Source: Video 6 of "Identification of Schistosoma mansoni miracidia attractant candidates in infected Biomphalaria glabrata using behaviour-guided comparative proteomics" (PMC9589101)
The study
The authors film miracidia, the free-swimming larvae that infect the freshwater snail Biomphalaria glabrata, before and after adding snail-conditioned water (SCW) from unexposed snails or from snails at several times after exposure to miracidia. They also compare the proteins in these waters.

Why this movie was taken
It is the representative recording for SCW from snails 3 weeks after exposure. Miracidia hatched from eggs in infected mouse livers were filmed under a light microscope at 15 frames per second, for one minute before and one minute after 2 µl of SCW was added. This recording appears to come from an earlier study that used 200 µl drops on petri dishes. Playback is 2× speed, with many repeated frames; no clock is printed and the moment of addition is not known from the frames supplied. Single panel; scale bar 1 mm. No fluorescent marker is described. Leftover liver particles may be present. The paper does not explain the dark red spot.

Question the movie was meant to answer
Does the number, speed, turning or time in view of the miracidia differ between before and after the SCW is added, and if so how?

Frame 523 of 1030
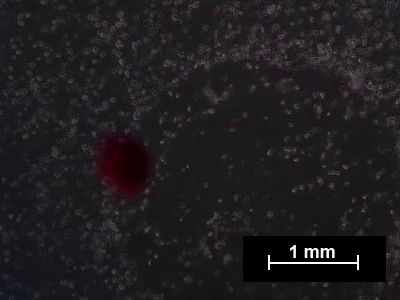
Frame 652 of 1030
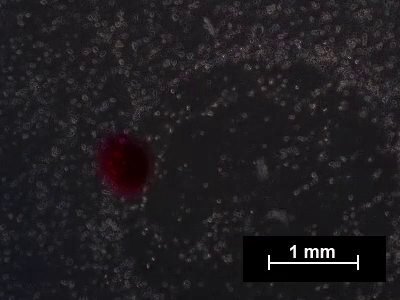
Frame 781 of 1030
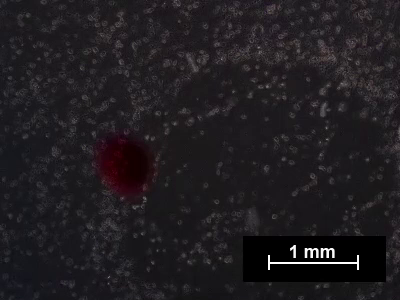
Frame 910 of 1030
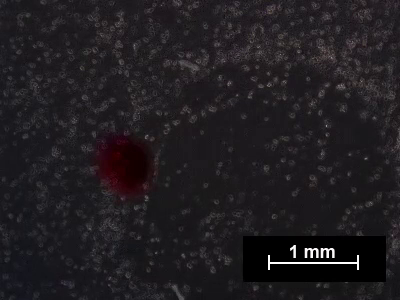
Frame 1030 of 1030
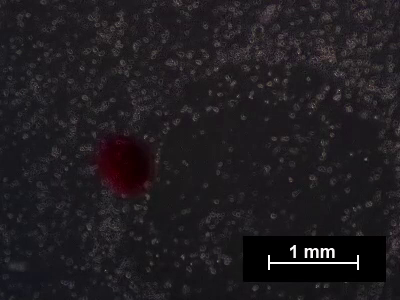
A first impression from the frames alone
Lasting switch from straight cruising to slower, winding swimming that raises occupancy without continued build-up. Seen in frames: before the tip, most views are empty and larvae cross singly or in pairs on nearly straight paths. Afterwards most views hold two or three larvae, often at a new angle or bent, until the end. Tracking in the notes gives a median speed falling from about 2.2 to 1.4 mm/s, typical turning per quarter second rising from about 10° to 28°, and mean number in view rising from about 0.4 to 2.4. The level is reached within seconds and then stays flat. Established: miracidia slow and turn more near host-snail molecules. Inference: water from snails 3 weeks after exposure is still active, and the plateau fits retention by slower, winding paths (kinesis), with larvae leaking out as fast as they enter, better than continuing directed attraction. The Milli-Q recording returns to baseline within about 10 s, so disturbance alone is an unlikely cause. This is a single recording with an unknown number of larvae in the drop.

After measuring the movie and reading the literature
Snail water slows larvae and more enter view
In one recording, after water from snails infected three weeks earlier was added, schistosome larvae swam more slowly, turned more and entered the view two to four times as often, more than slowing and random turning produced in a simple simulation.

Miracidia that cross this view on nearly straight paths become slower and more winding once water from snails three weeks after infection is added. The first reader's numbers stand in this single recording: 2.17 to 1.42 mm/s, 9.5 to 26.7 degrees per quarter second, and 0.36 to 2.36 larvae in view, with bootstrap intervals that do not overlap. Larvae are equally distinct before and after, so this is not a detection effect.

What could not be shown comes first for the mechanism. Turning back toward the drop was not detectable: the test gave nothing here, nothing for isolated larvae in the naive movie where crowding is obvious, and a positive result in Milli-Q. Cause and mechanism are therefore not seen in this movie.

The plateau is looser than claimed. Numbers swing from about 0.3 to 3.5, and a slow, rounded object fills the last eight seconds; without slow objects the last ten seconds average 1.24. The prompt onset is not clean either, because Milli-Q and 16-hour water show brief early rises.

The controls support an active cue, with a caution. A lasting rise appears with naive water and in none of the four other movies. Slowing is less specific: the 16-hour and 2-week movies also slow, without a lasting rise.

Retention by slow, winding swimming alone is weakly supported. Entries rise between 2-fold (tracks that cannot be restarts) and 4-fold (inner-box crossings), 3-fold by edge starts. Random slowing and turning in a patch gave a 1.2-1.5-fold rise in number and no extra entries; 0 of 720 runs matched the observed numbers. Turn-back at the cue edge helps and also flattens within ten seconds, so flatness cannot separate the ideas. But near-perfect turn-back matched in only 15 of 720 runs. Uneven supply or movement between depths remains open. These simulations assume the arena, patch and even starting distribution.

The source paper already holds the central result: Figure 1F appears to display this recording, and Figure 1G-J and Table 1 give nine replicates, described as aggregation and chemoklinokinesis. The supplied supplements concern proteins. A 2025 paper already describes stronger turning on leaving snail cue. What remains is small: entry rate as well as stay must be explained, and the course within the minute is not plotted in what I read. A decisive test would film the whole drop, with counted larvae, in replicates.

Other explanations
(1) Unbiased kinesis alone (the first reader's choice): accounts for slow winding paths and longer stay; 0 of 720 simulated runs match the number rise, and it predicts no extra entries. About 10%; it survives only if the simulation's uniform, flat-drop assumptions are badly wrong.
(2) Redistribution in depth, or an uneven local supply of larvae: with the nominal 30 larvae/100 ul evenly spread, 5-10 would be in view against 0.36, so most larvae were outside the view or plane. Could explain extra entries and the shortfall of turn-back. Cannot be tested in this field of view; 25-30% as a major contributor.
(3) Disturbance by the drop: supported by brief rises in Milli-Q and 16 h, and the texture is cleared in Milli-Q too; probably shares in the immediate onset. As the whole change about 5%, since Milli-Q does not last (1 of 1 here; nine replicates in the paper).
(4) Easier detection on cleared background: rejected.
(5) Debris or split tracks: a slow object inflates the last 8 s; fragmentation reduces the entry rise to no less than 2-fold.

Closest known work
Nearest: PMC9589101 (source, opened): the same slowing, turning, longer stay and more tracks; what is left is only the within-minute course and the entry-rate argument. PMC12704881 (passages opened): S. mansoni miracidia in snail-water gradients accumulate near the cue border and turn most when leaving it (boundary reaction); the mechanism question is already posed there. Differs: naive snail water/P12 in arenas, progressive accumulation with P12. PMC6358113 (passages opened): 2 ul of P12 or active fraction slows larvae, increases turning and congregation; weaker doses still change swimming but lose congregation. PMC6744689 (passages opened): susceptible-snail water raises larvae entering and staying, without significant change in speed. Roberts 1979 and MacInnis 1965, cited in these, were not opened.

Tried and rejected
Centre-directed turning and turn-back from tracks: uninformative, failed its controls. Decline of turning through the minute: not resolved. Detection artefact: rejected. Turn-back as full explanation: reproduces the numbers in 15 of 720 runs only. Slowing as specific to attractive waters: not in these movies, since 16 h and 2 week also slow. Limits: every second frame only, so steps are about two body lengths and angles are coarse; links in the dense naive movie are unreliable; movies 3-5 were detected by absolute difference; the time step assumes the first 251 samples cover 60 s.

